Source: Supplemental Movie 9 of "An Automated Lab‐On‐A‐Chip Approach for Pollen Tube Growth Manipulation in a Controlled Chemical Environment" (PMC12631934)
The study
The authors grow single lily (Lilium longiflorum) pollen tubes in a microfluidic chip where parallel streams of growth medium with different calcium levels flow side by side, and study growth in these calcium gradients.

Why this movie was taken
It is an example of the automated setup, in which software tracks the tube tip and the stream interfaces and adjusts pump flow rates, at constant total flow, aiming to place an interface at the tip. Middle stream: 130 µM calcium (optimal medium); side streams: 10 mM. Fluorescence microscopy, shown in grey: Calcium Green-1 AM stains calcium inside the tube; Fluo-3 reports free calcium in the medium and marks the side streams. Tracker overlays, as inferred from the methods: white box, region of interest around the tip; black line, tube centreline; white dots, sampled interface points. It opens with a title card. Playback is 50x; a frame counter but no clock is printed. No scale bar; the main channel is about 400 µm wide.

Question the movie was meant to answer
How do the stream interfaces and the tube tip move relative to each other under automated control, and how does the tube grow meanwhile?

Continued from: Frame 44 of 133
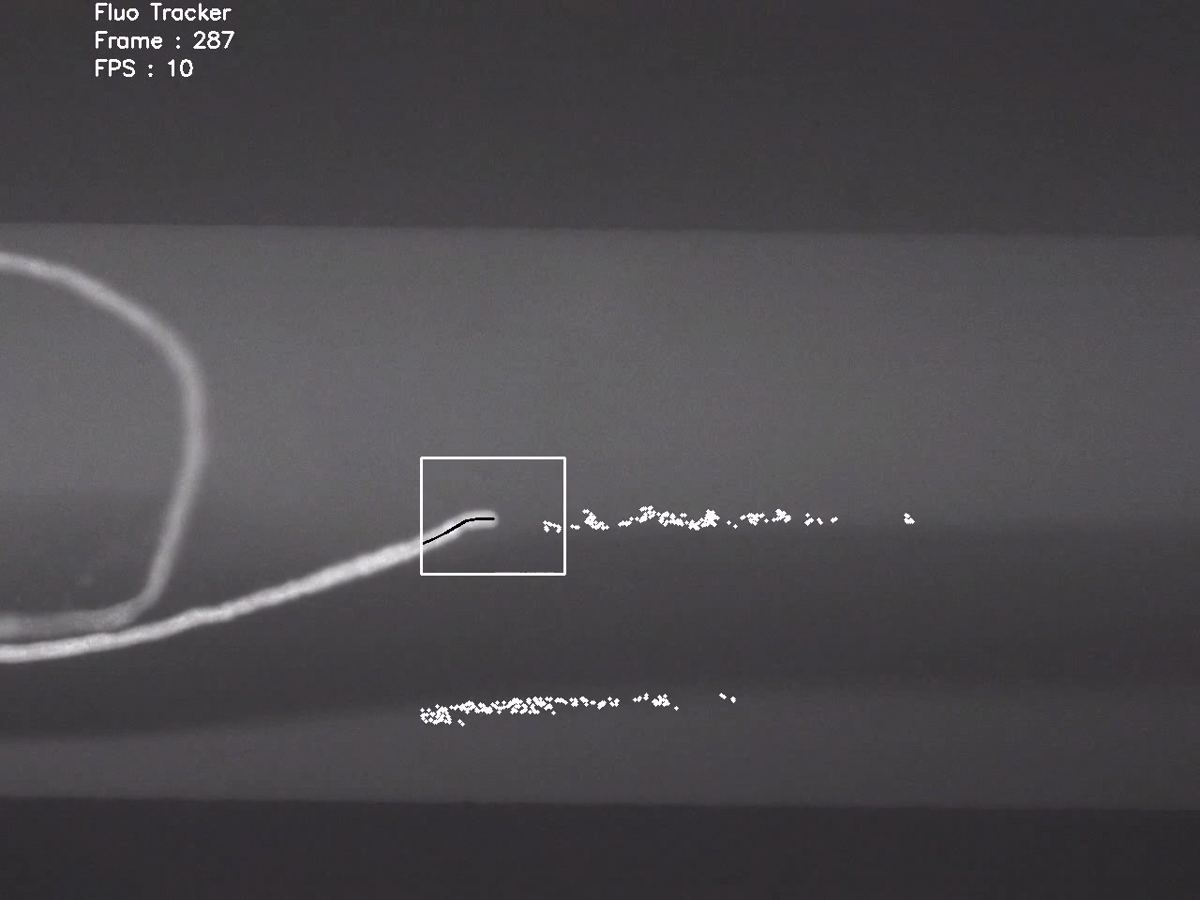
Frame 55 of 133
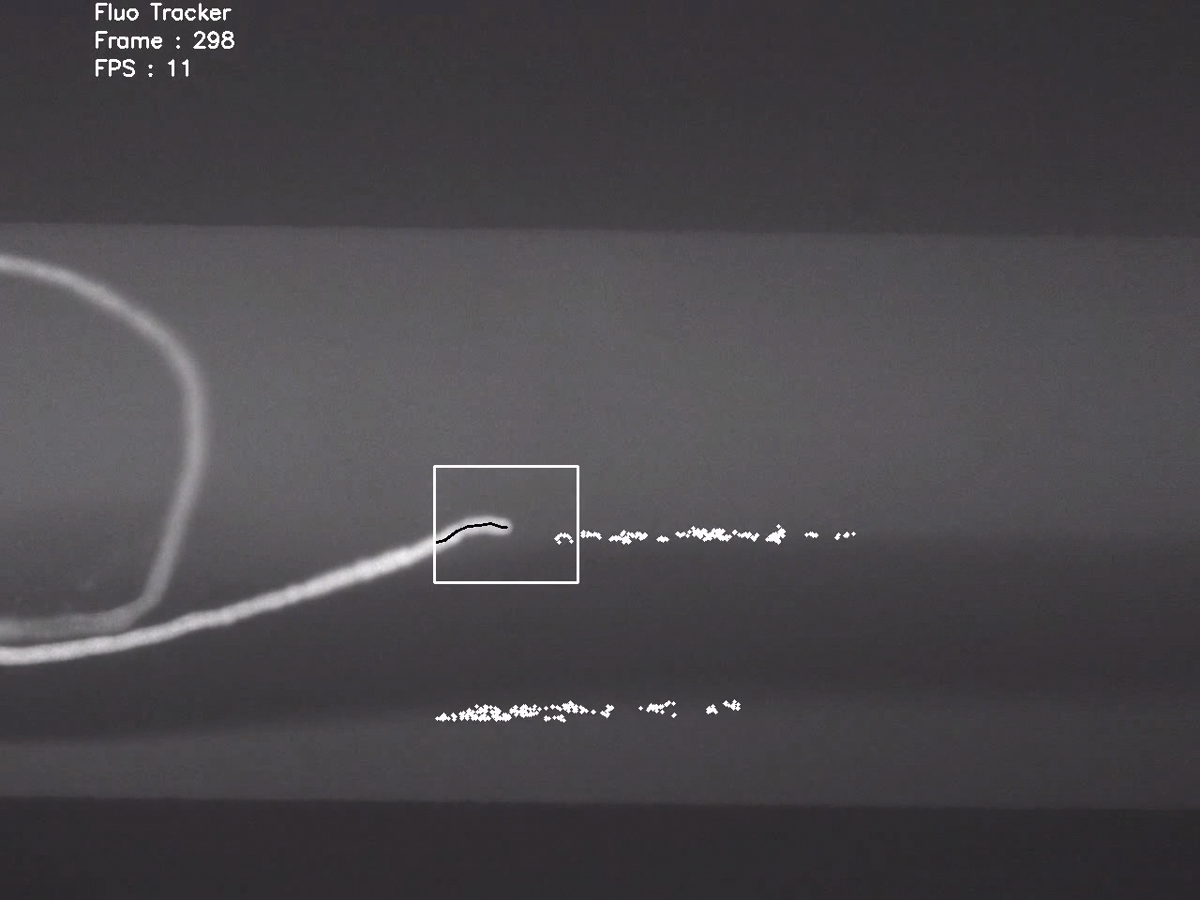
The tube keeps elongating at a near-steady pace while the calcium step slides past its tip. The apex gains roughly 9 µm along the channel on the approximate scale. Partway through, around frames 47–49, the shank steps about 2–3 µm toward the middle stream and the looping stretch about 1 µm, then both hold. That sideways part is passive, but most of the forward gain is new wall at the dome.

The nearer interface shifts about 10 µm toward the middle stream, mostly early in the interval and together with the step in the shank, so one flow change probably moved both. The farther one shifts about 4 µm in the same direction, so the 130 µM stream moves sideways and narrows slightly. The sampled step now lies about half a tube width to the low-calcium side of the dome's centreline, so the dome is probably mostly in the raised-calcium zone, though its exposure is still extrapolated from points ahead.

The newest stretch now arches gently, its apex tilting about 5° toward lower calcium. Asymmetric secretion or wall stiffening could produce this, but drag could also bend it. Calcium Green-1 near the tip gains a few percent relative to the shank, barely above its scatter, so the higher outside calcium has not flooded the cell.

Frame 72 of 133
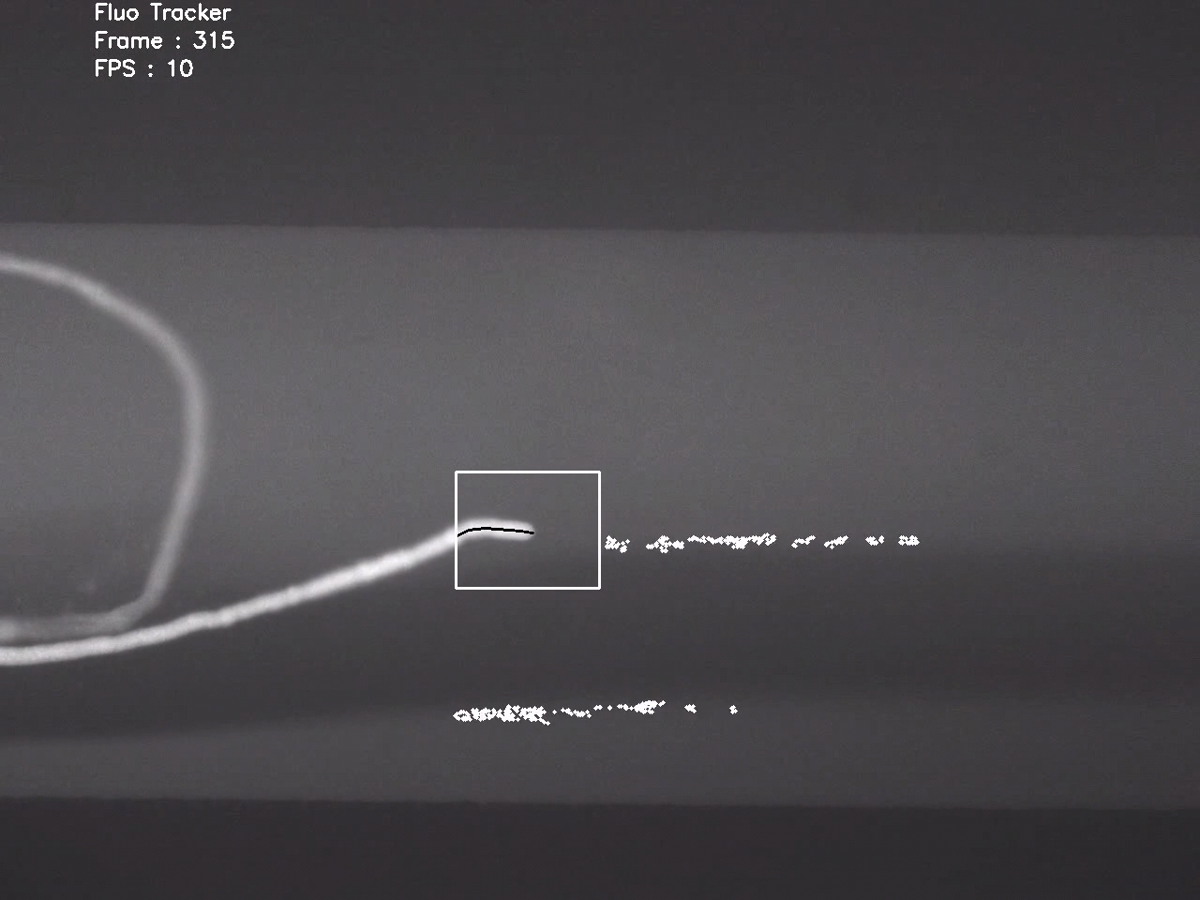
The tube keeps elongating at much the same pace, even though its dome has probably spent this stretch at or just inside the calcium step. The apex gains roughly 15 µm on the approximate scale while the looping stretch and older shank move less than 1 µm, so this is mostly new wall.

The nearer interface first backs off about 7 µm toward the high-calcium stream, lining up with the dome's centreline, then moves about 10 µm toward the middle stream near the end. The farther one hardly shifts. The step again lies just to the dome's low-calcium side, extrapolated from samples about 50 µm ahead.

Calcium Green-1 now brightens by roughly a sixth in the first 20 µm behind the apex, while the shank gains only a few percent and the tube's apparent width stays the same. The tip signal thus climbs to about the shank's level. Calcium may be rising in a dome that sits in richer medium, but dye accumulation or a thicker cytoplasm would look alike, and the climb does not follow the interface's back-and-forth.

The new wall extends at a steady tilt of about 5° toward lower calcium, lengthening the arch. With the shank at rest, growth is probably building this curve in, through uneven secretion or wall stiffening.

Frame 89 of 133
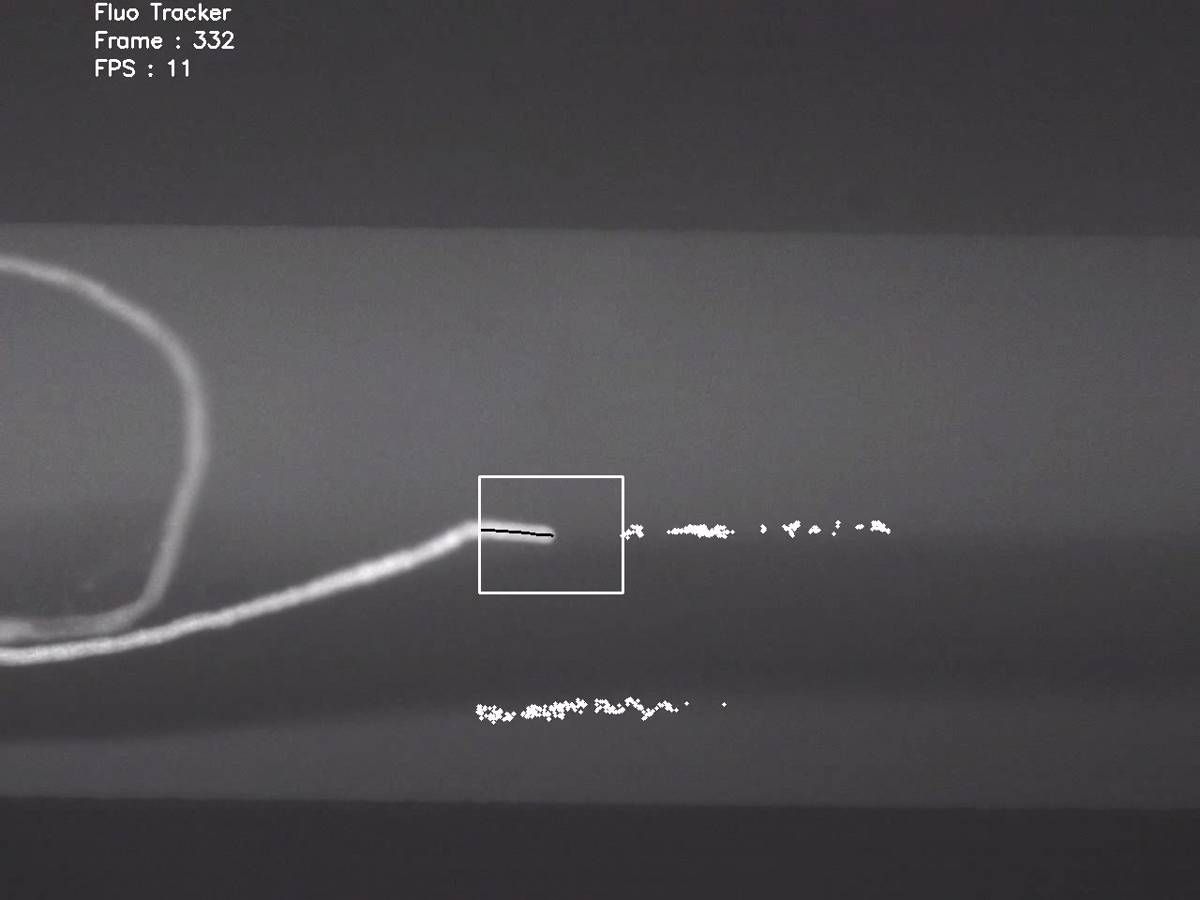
The tube keeps elongating at nearly the same pace, and now the calcium step moves back across its dome. The apex gains roughly 16 µm on the approximate scale while the looping stretch and older shank move only about 1 µm, so this is again mostly new wall.

The nearer interface retreats about 8 µm toward the high-calcium stream in two stages, one near the start and one late, with a small return between them, while the farther one stays within its scatter. The step passes from the dome's low-calcium side to just on its high-calcium side. The apex itself drifts only 1–3 µm, so the flow, more than growth, changed its probable exposure.

Calcium Green-1 near the tip holds at its raised level at first, then eases back by about a tenth as the step withdraws, while the shank barely changes. That order would fit calcium in the dome following the medium, but dye dilution by growth or bleaching could also begin here.

The new segment extends almost straight, still tilted slightly toward lower calcium, and leaves the bend behind. That favours a curve built in by growth over one held by drag, but shows no continuing turn. Elongation stays steady, so the tip tolerates these small, diffusion-blurred changes.

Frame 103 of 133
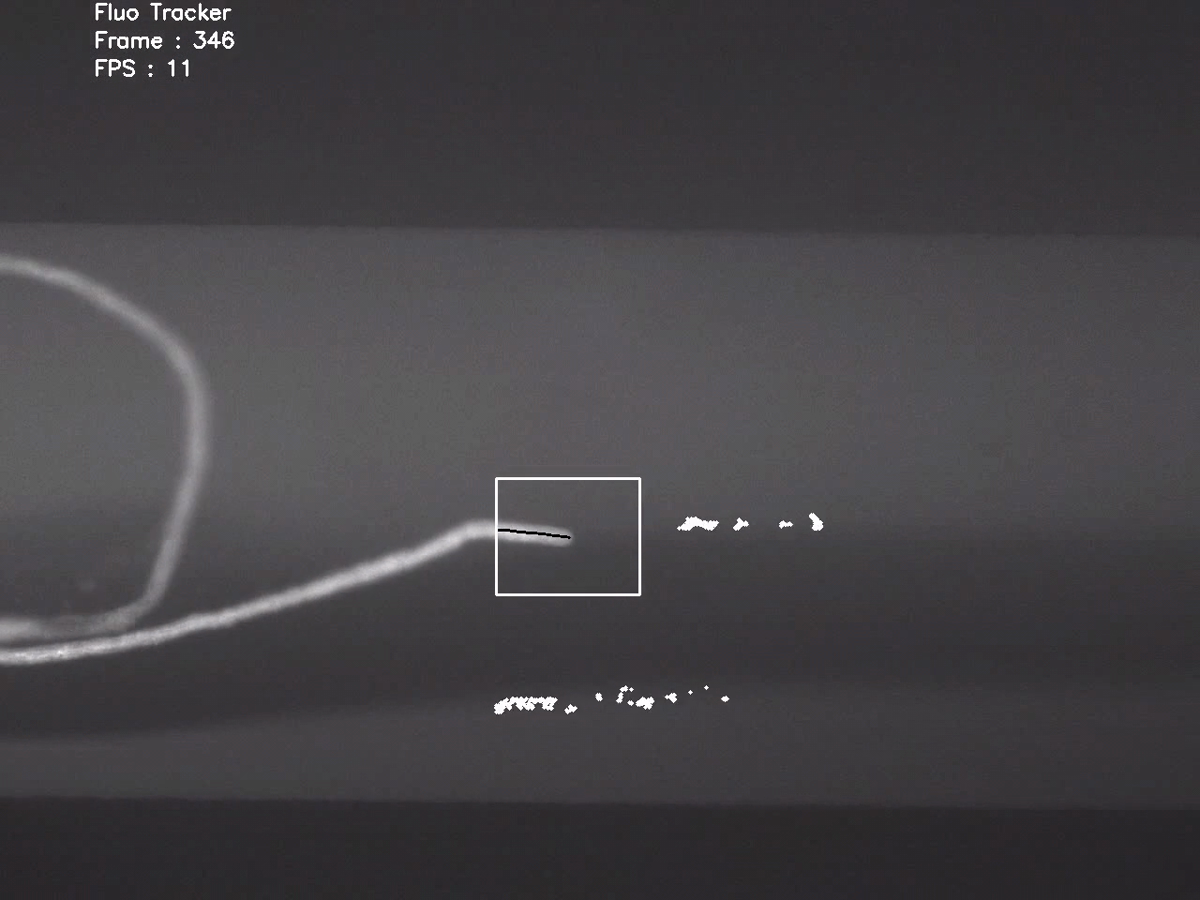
The tube keeps elongating at an almost unchanged pace while the calcium step sweeps across its tip and back. The apex gains roughly 12 µm on the approximate scale, with the older shank and looping stretch nearly at rest, so wall is still being added at the dome.

The nearer interface first moves about 13 µm toward the middle stream, passing to the dome's low-calcium side, then reverses faster by about 17 µm. It ends most of a tube's width to the high-calcium side, so the dome probably lies mainly in lower-calcium medium, although the closest samples are now about 75 µm ahead. The farther interface shifts several microns in the reversal's direction, so the stream ends displaced sideways, as if the controller were overshooting.

The tip drifts only 1–2 µm and keeps its slight tilt, without following the swing. Growth probably averages out such brief changes, since wall assembly and any turning take time. Calcium Green-1 dims at the dome by about a quarter and in the shank by less than a tenth, and it does not brighten while the step is on the low-calcium side. Thus the tip signal does not track this swing; dye dilution, bleaching or lower calcium could each contribute.

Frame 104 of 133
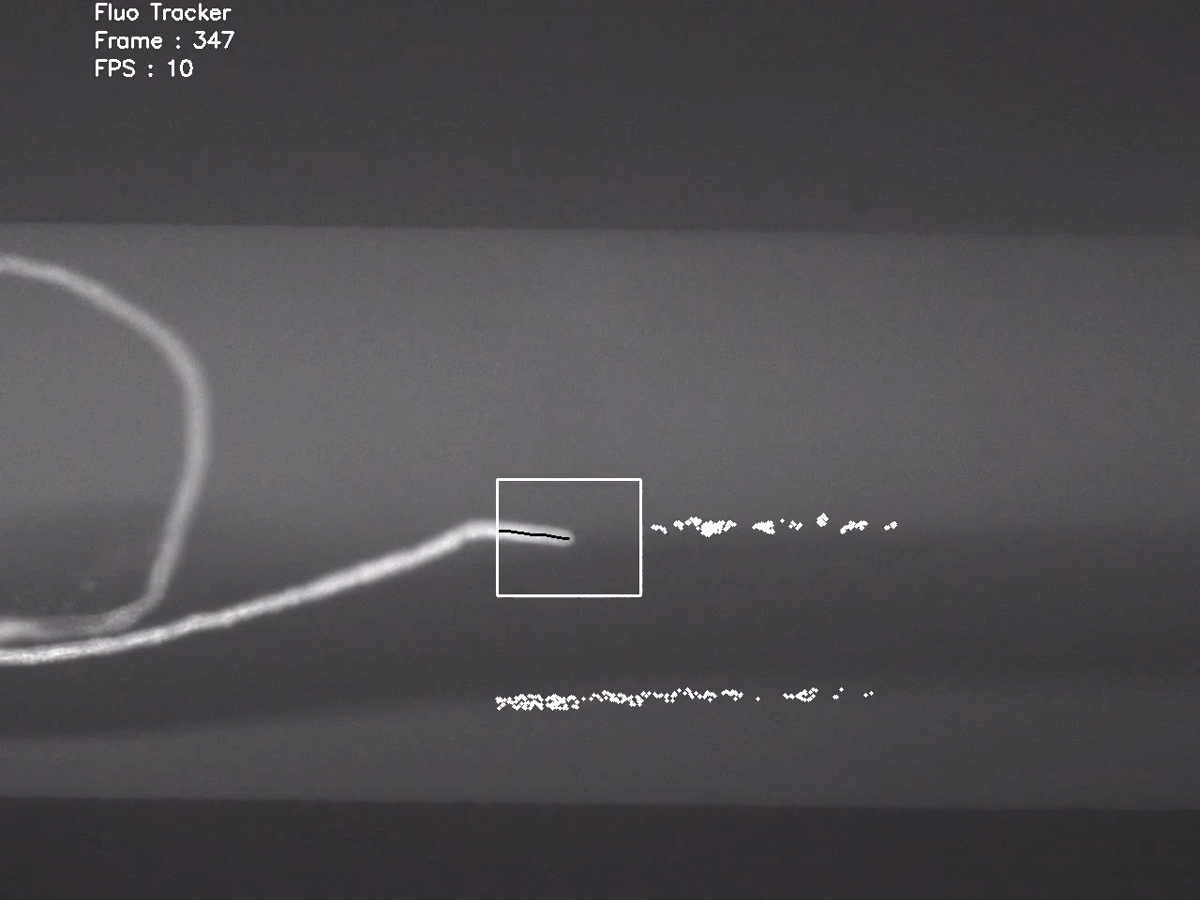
The tube does not visibly change over this single step. At the earlier pace the dome should add less than 1 µm, and the small advance seen is no more than tracking jitter. The shank and looping stretch stay still, the slight tilt persists, and Calcium Green-1 shows no new tip rise beyond a brightening of the whole field.

The reversal of the nearer interface has at least paused: its samples move only a micron or two back toward the tip, within their scatter, and the farther interface also holds. The tracker now finds many more points along both, reaching to about 55–60 µm ahead of the apex. Because the whole image brightens in this step, channel walls included, that gain is more likely easier detection than a change in the streams. These closer points still lie most of a tube's width to the high-calcium side, supporting the view that the dome sits mainly in lower-calcium medium. Any growth response to that change would need longer to show.

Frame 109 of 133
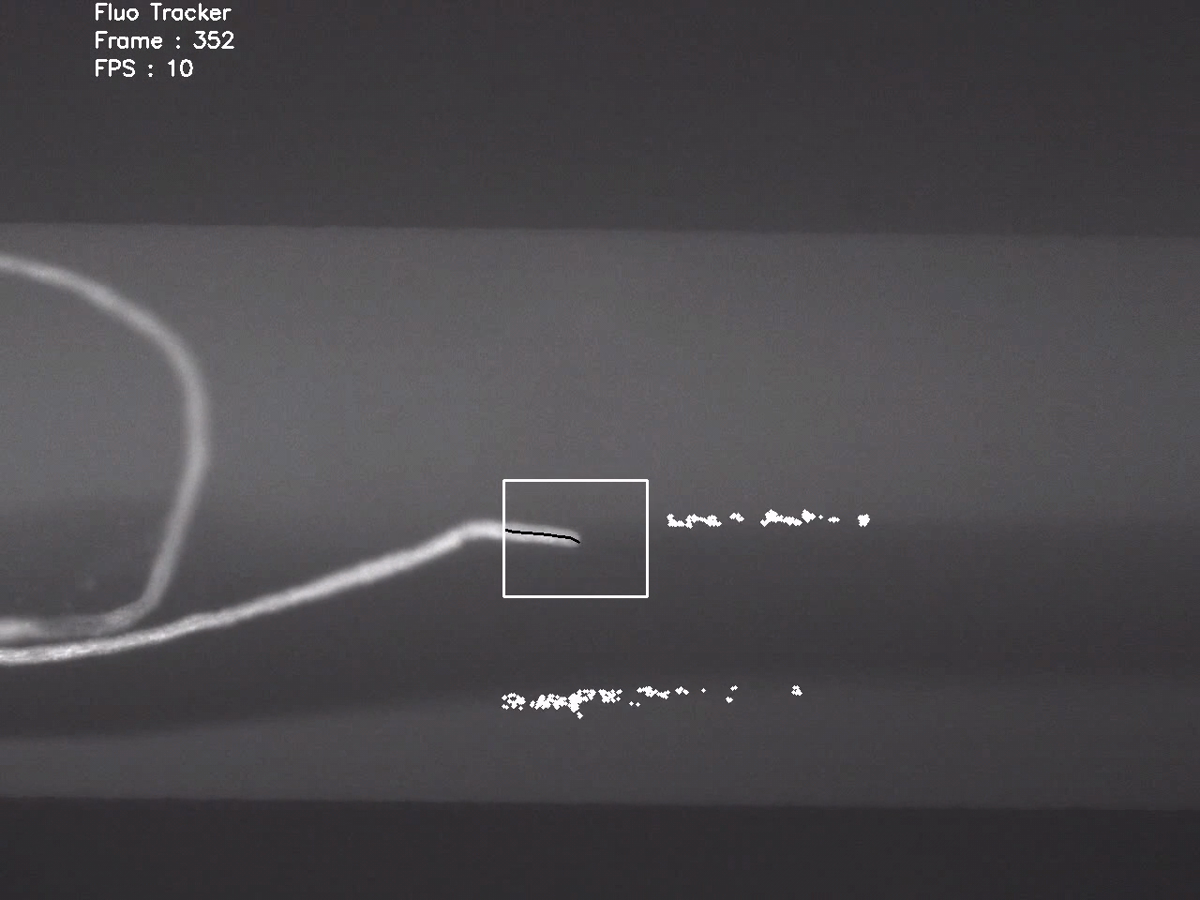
The tube keeps adding wall at its apex at about the same pace, with its dome probably now mainly in the lower-calcium medium. The tip gains roughly 5 µm along the channel on the approximate scale, while the older shank and looping stretch stay still.

The nearer interface backs off about 4 µm farther toward the high-calcium stream, almost all at the start, then holds. It now lies about 14–15 µm, a full tube width or slightly more, to the dome's high-calcium side, judged from samples roughly 60 µm ahead. The farther interface stays within its scatter, so the middle stream widens slightly and the controller has not yet brought the step back to the tip.

The apex drifts only a micron or two toward lower calcium, as expected from its existing tilt. The centreline hooks that way at its end, and the outline of the dome begins to lean with it, so a slight new turn may be starting, although it is still close to the tracing error. Calcium Green-1 shows no new tip rise, and the cell neither visibly speeds up nor slows.

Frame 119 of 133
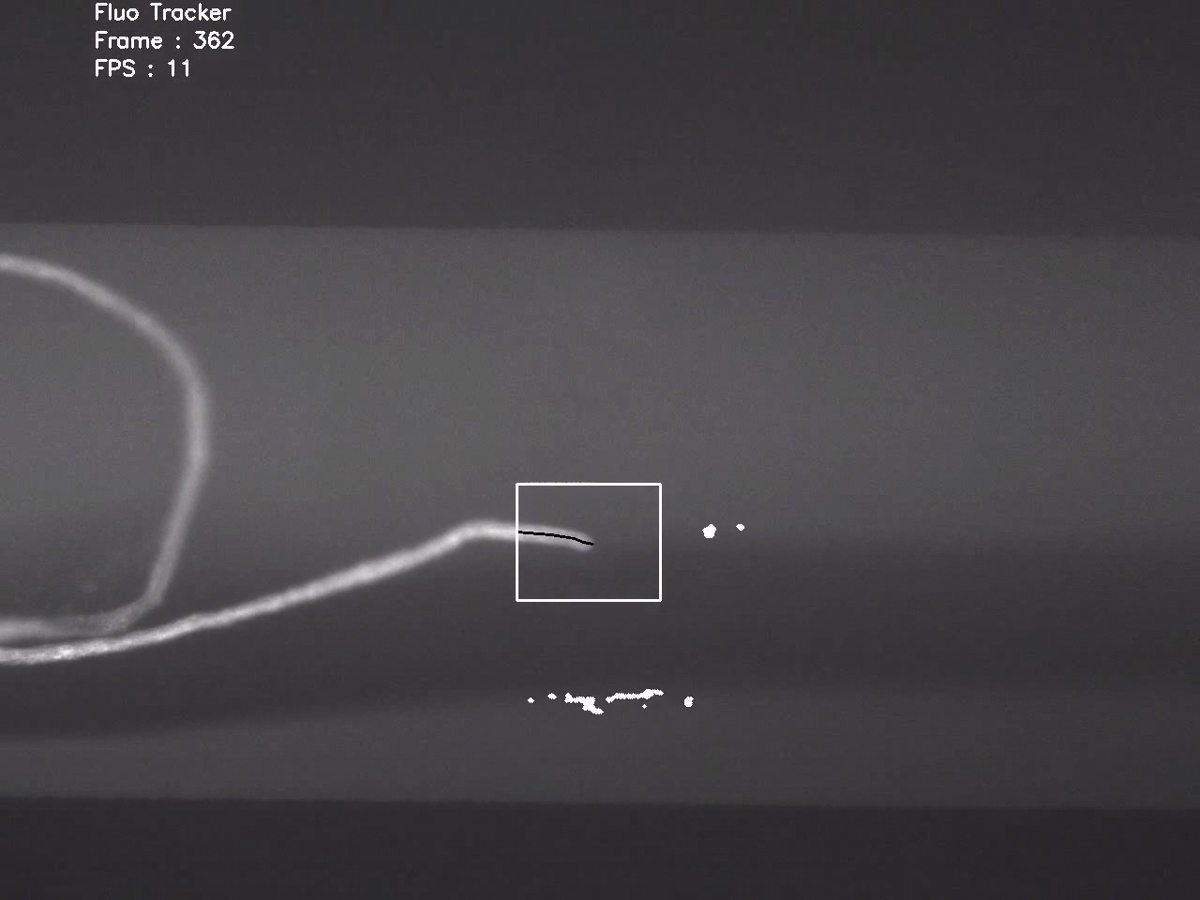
The tube keeps elongating at about the same pace and now turns slightly toward lower calcium. The dome gains roughly 9 µm on the approximate scale, while the older shank and looping stretch stay still, so wall is still being added at the apex.

The Calcium Green-1 signal curves gently with the centreline near the tip, whose tilt roughly doubles, from about 8° to about 15°. Slightly more secretion or a softer wall on one side of the dome could produce it, but drag on the young tip or normal wandering could too, and one small bend does not establish a calcium response.

The nearer interface holds at first, then creeps about 7 µm back toward the tip while the farther one stays within its scatter, narrowing the 130 µM stream. The sampled step remains about 10 µm to the dome's high-calcium side, so the turn happens while the dome is probably mainly in lower-calcium medium. Only a few samples, about 80 µm ahead, support this, and the Fluo-3 edge, which shifts the same way, lies somewhat closer. Calcium Green-1 shows no tip rise; the tip dims further relative to the shank.

